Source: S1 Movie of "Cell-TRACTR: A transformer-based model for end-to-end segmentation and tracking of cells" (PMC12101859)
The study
The authors build a deep learning model that outlines cells in time-lapse microscopy images and links them from frame to frame, including through division. They test it on bacteria in a microfluidic device and on mammalian cell nuclei.

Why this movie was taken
It is an example from the bacterial test set, which was not used to train the model. It shows Escherichia coli in one chamber of the "mother machine", a microfluidic device in which bacteria are confined to single-file lines. The strain is not stated in the text available. The grey image is the microscopy picture (apparently phase contrast); the colours are not fluorescence but the model's output laid over it. Each colour is one cell being tracked, shown as a filled mask with a bounding box. Black arrows mark divisions called by the model. Single panel; one frame every 5 min; the printed clock runs from 0 h 00 min to 16 h 30 min. No scale bar.

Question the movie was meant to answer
How do the bacteria in the chamber grow, divide and move over time, and how well do the model's outlines, colours and division arrows follow them?

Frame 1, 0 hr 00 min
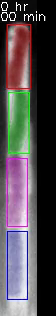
This chamber holds a single file of four E. coli, each a rod that lengthens by inserting new peptidoglycan along its side walls while keeping its width nearly constant. In E. coli generally, an FtsZ ring then assembles at mid-cell and directs septum building, splitting the rod into two similar daughters. A mother machine trench is closed at one end and open to flowing medium at the other, so nutrients diffuse in and growth pushes cells outward. The cell at the closed end, probably the top one here, is the "mother": it keeps its old pole against the wall and stays, while its descendants are eventually expelled. The movie will show repeated rounds of growth, division and displacement, and test whether the model keeps each cell's identity through them.

At the start, the four rods have similar lengths, several times their width, and none shows a clear mid-cell constriction or a called division. They may be at comparable cell-cycle stages, but one frame cannot establish that or show that they are growing. The two innermost cells lie slightly slanted, with bright gaps beside them, so the trench is a little wider than a cell. The masks separate all four at their poles; their contrast weakens toward the presumed exit, where the background brightens.

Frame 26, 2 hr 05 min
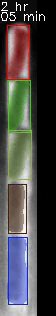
The chamber is growing exponentially and renewing itself from its innermost cell, which stays at the top wall while every original neighbour is pushed out, the last by 1:05. This confirms the closed end and the mother. She divided at 0:05, 0:40, 1:10 and 1:40. From 0:40 to 1:00 she lengthened by nearly half, implying a doubling time of 33 to 39 minutes, so her elongation and division rates roughly match. All five cells now present descend from her.

The file began in near synchrony: all four cells divided together at 0:05, so they did share a cycle stage at the start, although none had a clear waist one frame before. Every cell still in view divided together again at 0:40 and at 1:10. The next round spread over 10 minutes, from the mother at 1:40 to one unusually long cell at 1:50, which had needed 40 minutes. Close relatives with a common birth time therefore drift apart within a few cycles, as small differences in septation timing add up.

The colours preserve the mother's identity through each round, with her new daughter appearing on the exit side.

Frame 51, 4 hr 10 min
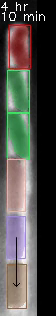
The chamber has replaced itself again: no neighbour present at 2:05 remains, and all six current cells descend from the mother. She divided four times, at 2:20, 2:50, 3:20 and 3:55. Her lineage's outward spread gives a doubling time near 34 minutes, so growth stays steady and division keeps pace. At 3:50 she was long and seemed waisted near mid-cell, probably a closing septum, and she is now short.

Displacement is driven by growth upstream. The daughter she bore at 2:50 was pushed outward and divided at 3:25; its inner half then moved farther in each successive 20 minutes, as the cells behind it lengthened exponentially. That inner half has now divided in turn near the exit, after about 45 minutes, where the arrow marks its outer daughter.

The two like-coloured cells below the mother are her newest daughter, born at 3:55, and the inner half of an older daughter that split at 4:00, so colour alone is a poor lineage guide here.

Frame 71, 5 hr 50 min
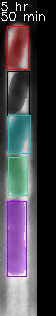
The chamber keeps the same growth rhythm but shows division timing being corrected for size. The mother divided three more times, at 4:40, 5:10 and 5:40. Cells throughout the file lengthened by about half in 20 minutes, so doubling stays near 33 minutes regardless of position, with no sign of nutrient shortage at the closed end.

At 4:25 the mother's newest daughter split while fairly short, giving two unusually short cells. Both elongated at the common rate, were still undivided at 5:00 after doubling, and then divided together by 5:05, about 40 minutes after birth. They added nearly as much length as other cells but divided shorter. Adding a set length before division, and so reaching a shorter final length from a shorter birth length, fits the "adder" rule known from other E. coli work (PMC11137094), though two sisters cannot prove it.

Every 4:10 neighbour and its progeny has been expelled. The outermost cell, born at 5:15, has more than doubled without visible constriction, so it is probably near division. The model kept its identity as it moved outward.

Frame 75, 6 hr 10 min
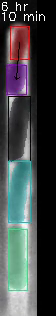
The file keeps doubling about every 30 minutes, in line with earlier estimates, and the mother has completed another cycle. She lengthened by roughly 40% up to 6:05, then split near her middle by 6:10 into two short cells of nearly equal length. Her immediate neighbour, probably her previous daughter, was about the same length as her at both 5:50 and 6:05 but has not separated. Division timing in such close relatives can therefore differ by at least several minutes. The other two remaining cells are now equally long and probably close to dividing.

The long outermost cell did divide, by 5:55, as expected; its outer daughter was gone by 6:00 and its inner one by 6:10. Each left an apparently empty outlet, although growth upstream should have pushed it only partly out, so medium flow probably pulled it free.

The mother's new daughter reuses the expelled cell's colour; they are different cells.

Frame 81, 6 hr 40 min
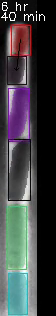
The mother completes another full cycle, from one division seen by 6:10 to the next by 6:40. She lengthened by about two-thirds before splitting near her middle, giving a doubling time close to 34 minutes, so growth and division remain balanced.

The late neighbour and the cell beyond it both divided by 6:20. The neighbour therefore followed the mother by about 10 minutes and reached a greater length, making its daughters longer at birth than she was. By 6:40 those daughters exceed her last visible pre-division length but remain undivided, having so far added somewhat less length than she did. That again fits an adder better than a fixed division length, though the sample is small.

The outermost cell was gone by 6:20 without a visible division, and a newborn followed by 6:30. Both vanished within one frame, supporting removal by flow at the outlet. The present outermost cell only looks shorter because the image edge cuts it off. Its predecessor's colour now marks one of the neighbour's daughters.

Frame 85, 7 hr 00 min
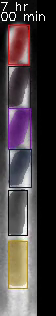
The file passes through a burst of divisions, then all six survivors elongate. Three outer cells each split near the middle by 6:50. The innermost of them is the daughter the mother bore at 6:10, so it took 40 minutes; the other two are the late neighbour's daughters, born at 6:20, which took 30, so their delay was only temporary. The mother's daughter was clearly the shortest at birth and took longest, as size correction by added length predicts. The three reached visibly different lengths yet separated within the same five minutes, so a fixed division length is unlikely.

The two of these lineages still in view each lengthened by about half in 20 minutes, keeping doubling near 34 minutes. The mother and her newest daughter also elongated but have not divided. The mother's gain along the trench looks smaller, probably partly because she swung from nearly upright to slanted, which hides some of her growth.

The 6:40 outermost cell was gone by 6:45, plausibly pushed out of view. The next one's two daughters both vanished by 6:55, leaving an empty outlet, which again suggests removal by flow.

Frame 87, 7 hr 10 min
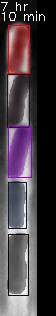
The chamber is in a pure elongation phase: no cell divides, and growth alone drives the file outward. The four innermost rods together lengthen by about a quarter in 10 minutes, implying doubling near 31 minutes, though less slanting exaggerates the gain slightly. Displacement accumulates from the closed end: the mother's daughter shifts little, while the fourth cell moves several times farther, carried by growth behind it. As the fourth cell moves outward it straightens and parts from its inner neighbour, so contact is probably looser toward the outlet.

The mother and her daughter, separated by 6:40, are still undivided at about 30 minutes, her previous cycle length. The third cell, about 10 minutes younger, is already similarly long, having been born longer. Size alone therefore does not reveal age.

The outermost cell reached the view's edge by 7:05 and was gone by 7:10. The growth behind it seems insufficient to push it completely out of view, so flow probably removed it, as before.

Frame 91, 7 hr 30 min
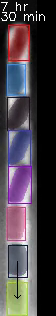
The chamber leaves its elongation phase in a loose wave of divisions: all four inner cells split once, leaving eight. The mother's daughter separates by 7:15, the mother and third cell by 7:20, and the fourth by 7:30. The mother took about 40 minutes this time, against 30 last cycle, so her interval varies although she kept elongating. Her retained half looks modestly longer than her new daughter, so this septum was probably slightly off-centre.

The third and fourth cells, probably sisters from 6:50, separated about 10 minutes apart. The fourth was shorter at 7:10, yet reached the greater length before dividing, which a strict adder would not predict; septation timing is evidently noisy. It lengthened by about a third in 15 minutes, keeping doubling near 34 minutes.

Several inner newborns tilt as they lengthen, probably wedged by neighbours, while outer cells stay straight. The former outermost cell was gone by 7:20, again faster than growth alone explains.

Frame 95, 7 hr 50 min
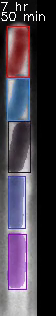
The chamber returns to pure elongation: no cell divides, although the five survivors are now about 30 to 35 minutes past birth, close to the average doubling time. Their summed length rises by about 45%, giving a doubling time near 37 minutes. This is a slight underestimate of growth for cells that tilt, so the underlying rate is probably unchanged. None shows a clear waist, but a wave of divisions is probably near because these close relatives were born within about five minutes of each other.

The mother keeps her length advantage over her daughter, as exponential growth from an uneven split predicts. The daughter tilts by 7:50, probably wedged between lengthening neighbours, while the fourth and fifth cells straighten and separate as they move outward. Compression therefore seems to build toward the closed end and relax toward the outlet.

The two newborns nearest the outlet vanish by 7:35 and the next cell, undivided, by 7:50. Growth behind them would have left parts visible, again favouring removal by flow.

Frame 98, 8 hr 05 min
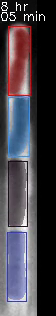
The chamber stays in elongation: no cell separates, although the four survivors are now about 45 to 50 minutes past birth, beyond one doubling time. The wave of divisions I expected has therefore not yet arrived. Their summed length rises by about a third in 15 minutes, so doubling near 35 minutes continues and septation, not growth, is what lags. The mother now narrows and bends near mid-cell, possibly a closing septum, though a slight kink between the walls could look the same. In E. coli generally, elongation continues while the FtsZ ring constricts, so a late septum simply yields longer daughters.

The mother's daughter appears to lengthen fastest, partly because she straightens. The third cell swings upright by 8:00 as a gap opens behind it, consistent with looser packing toward the outlet. The fifth cell vanishes undivided by 8:00; growth behind it should have left much of it in view, again favouring flow.

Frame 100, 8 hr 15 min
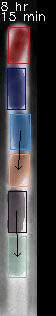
The delayed wave of divisions has arrived: all four cells split once within 10 minutes, the mother and fourth by 8:10, the second and third by 8:15. The mother divides where she narrowed at 8:05, so that waist was probably a closing septum rather than only a kink. The third cell becomes two equal cells in a single five-minute step, as expected if final septum closure is quick relative to the cycle.

The intervals since birth were about 50 to 60 minutes, against 30 to 45 earlier for the mother, while the third lineage still lengthened by about a quarter in 10 minutes. These four had been born short and grew 2.2- to 2.8-fold, ending about as long as the cells that divided at 0:40. The long cycle therefore restored size. Yet they added about a third more length than cells in earlier cycles, so size correction alone does not explain the delay; its cause is not visible, though shared birth time probably explains the near-synchrony.

Both of the fourth cell's daughters are gone by 8:15. Growth behind should have left the inner one in view, again implicating flow.

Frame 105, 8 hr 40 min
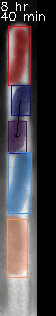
The file returns to steady elongation, and normal septation timing begins to recover after the delayed cycle. The mother's daughter separates near mid-cell by 8:40, about 30 minutes after birth, against 50 to 60 minutes for the cells dividing around 8:10. The four innermost lineages together lengthen by about 55 to 65% in 25 minutes, a doubling time between 34 and 39 minutes, so growth has continued at a similar or slightly slower rate and the earlier lag probably lay mainly in division.

The mother and this daughter were born nearly equal at 8:10, but the daughter lengthens faster and by 8:35 is almost a fifth longer, which slant explains only in small part. The mother now matches the daughter's last undivided length but has not split. Sisters of equal birth length can therefore differ in elongation, and division follows length rather than age here. The match is loose, because the outermost cell was at least as long at 8:35 and still undivided.

The three inner cells come to lean between the walls as they lengthen, while the fourth briefly tilts, then straightens as it moves outward, again suggesting tighter packing toward the closed end. The two outermost cells vanish undivided, by 8:30 and 8:40. Upstream growth should have left part of each visible, favouring removal by flow.

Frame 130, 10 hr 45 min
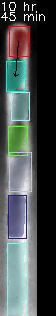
The chamber has renewed itself from the mother again: every 8:40 neighbour and its descendants are gone, and all seven cells present trace to her since 9:30. The file now reads as her pedigree outward: her newest daughter, two cells from the daughter born at 10:05, then three from the daughter born at 9:30. She divided four times, at 8:45, 9:30, 10:05 and 10:45. Her cycles of 35 to 45 minutes are mostly longer than the 30 to 35 common before 6:40.

Sister timing still varies, by a little. At 9:40 the mother and her newborn were nearly equal, yet she divided by 10:05 while this daughter grew longer than she had and split one frame later, by 10:10, leaving larger progeny.

From 10:05 to 10:45 the two innermost lineages each slightly less than doubled, whereas the next one outward grew at least 2.2-fold, with its outermost cell cut by the image edge. This weakens my 5:50 claim of position-independent growth: slight nutrient limitation at the closed end is possible, though tilt and mask error could contribute.

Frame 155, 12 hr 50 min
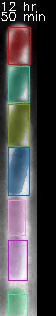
The chamber rebuilds itself from the mother once more, but on a slower rhythm than early in the movie. She divided three times (between 11:25 and 11:50, 11:50 and 12:10, and 12:30 and 12:50), and all seven present cells trace to her since 11:25. Her elongation, summed through those splits, gives a doubling time near 39 minutes, against about 33 earlier. Growth and division have therefore slowed together. From 10:45 to 11:25 her two nearest neighbours also about doubled, so the slowing is probably shared rather than ageing of the mother; its cause is not visible.

No lasting growth gradient appears along the file: from 12:10 to 12:30 five successive cells each lengthened by about 50 to 65%. This weakens my 10:45 suggestion of nutrient limitation at the closed end.

Sister timing still differs. By 12:10 one of two apparent sisters, of similar length at 11:50, had divided, while the outer one was still lengthening as it was pushed across the image edge.

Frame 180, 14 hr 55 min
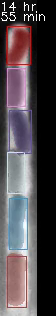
The chamber replaces itself from the mother again, and her neighbours elongate faster than she does without dividing faster overall. She divided three times, at 13:15, 13:55 and 14:35, each cycle taking 40 minutes, and all six present cells trace to her since 13:15. The cells outside her lengthened by about half in each 20 minutes, a doubling time near 34 minutes, whereas hers, summed through her divisions, is 40 to 45. Her position, ageing, or underestimated length from slanting and mask error could explain her lag.

In all three cycles her newest daughter, born no longer than her, split one frame before she did. Cells farther out took 40 to 50 minutes, no quicker than the mother, whereas most cells before 6:40 divided within 40. The lengthened cycle noted at 12:50 is therefore still shared along the file, and only the mother's slower elongation is particular to her. She now divides at a shorter length than early in the movie. By 14:35 the four innermost cells had all divided within five minutes, despite their different lengths.

By 13:50 and 14:35 the outlet was empty where growth alone should have left parts of outer cells, again favouring removal by flow.

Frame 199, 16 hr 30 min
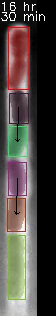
The chamber ends still renewing itself from the original mother: all six final cells trace to her division at 15:25. She divided again at 16:10, after reaching the greatest length of any of her cycles. Her lineage grew about 4.5- to 5-fold from 14:55 to 16:15, doubling every 34 to 37 minutes, while her neighbour's grew about 3.2-fold by 16:00, doubling near 39. The growth lag I gave her at 14:55 was therefore not lasting, so ageing of the old-pole cell is not supported. Her last two cycles still took 50 and 45 minutes, and her 15:25 daughter's also took 45, so slow division remains shared.

Septation timing remains loose. By 16:00 the mother and her daughter were longer than the next two cells outward had been at division, yet had not split; those two had. At 16:30 two lineages divide as the arrows mark, only 20 minutes after they were born long, while the mother and outermost cell, similarly long, have not. She now narrows near mid-cell, probably at a closing septum.

Growth alone could have pushed out the two outermost 16:00 cells by 16:15. By 16:30, however, part of the next cell should have remained, suggesting that flow helped remove it.

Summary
The chamber is a lineage that renews itself from one cell. The mother keeps her place at the closed end, elongates and divides near mid-cell, and growth pushes her descendants toward the outlet, where medium flow, which in such devices flushes out extra cells (PMC5938360), probably removes some early. By 1:05 every cell present was hers, and the file was replaced repeatedly after that. She divided 27 times over 16.5 hours. The file began in near synchrony: all four cells divided at 0:05, and every cell in view again at 0:40 and 1:10, before timing drifted apart. The rhythm then slowed. Her cycles averaged 33 minutes up to 6:40 and 41 afterwards; those of other cells went from about 35 to 40. Her lineage's spread along the trench doubled every 34 minutes in the first hours, about 40 between 7:20 and 15:10, and 37 at the end. The longest delay came from 7:20 to 8:15, when four cells born short needed 50 to 60 minutes and then all divided within 10. At 16:30 two lineages divide while the mother, similarly long, only narrows near mid-cell. Inner cells often lean between the walls, and outer cells straighten as packing loosens.

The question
The movie answers the biological half clearly: the cells elongate, split near the middle and move outward, faster the more growth lies behind them (6:50 to 7:10, 8:05 to 8:15). It answers the model half partly. The mother's identity holds throughout, masks separate touching and slanted cells (7:30), and arrows join plausible new sisters (6:10, 8:40, 16:30). The division at 8:10, where she had narrowed at 8:05, independently supports one call. No cell is left unmasked when the outlet empties in the cases checked. Colours are reused for different cells, so colour alone does not give lineage, and at 13:10 her box stops short of her mask. No manual annotation is shown here. In the paper's companion movie of another chamber with annotation, the model kept two cells merged past their annotated division on a few occasions, usually for a single frame, so late calls are possible here too.

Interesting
1. From about 7:20 to 8:15 division lagged while growth continued. The cells had been born short, so part of the delay restored size, but they added about a third more length than earlier cells. This could mean a passing delay in septum assembly or chromosome segregation, or chance shared by close relatives. I am fairly sure of the lag, not its cause. Labelled FtsZ and nucleoids, with an SOS reporter, across many chambers would test it.

2. Across about 100 complete cycles, added length shows no correlation with birth length, while cells born shorter take clearly longer to divide. That is the adder pattern known from other E. coli work (PMC11137094), with much scatter: equal sisters can divide 10 minutes apart. My confidence is moderate, since masks, tilt and five-minute steps blur length. Many chambers with labelled membranes and faster imaging would separate the adder from noisier models.

3. The whole file slowed after about 7 hours, and the mother did not slow more than her daughters: her cycles and those of the daughters born beside her average about 37 minutes each. Other work finds that old-pole daughters elongate more slowly (PMC11578582); here her slower elongation around 14:00 did not last. A shared change, such as temperature, medium supply or friction in the trench, fits better than ageing, but nothing in the movie reports it. My confidence in the slowdown is good, in its cause low. Comparing neighbouring chambers at the same times, with logged temperature and flow, would test it.

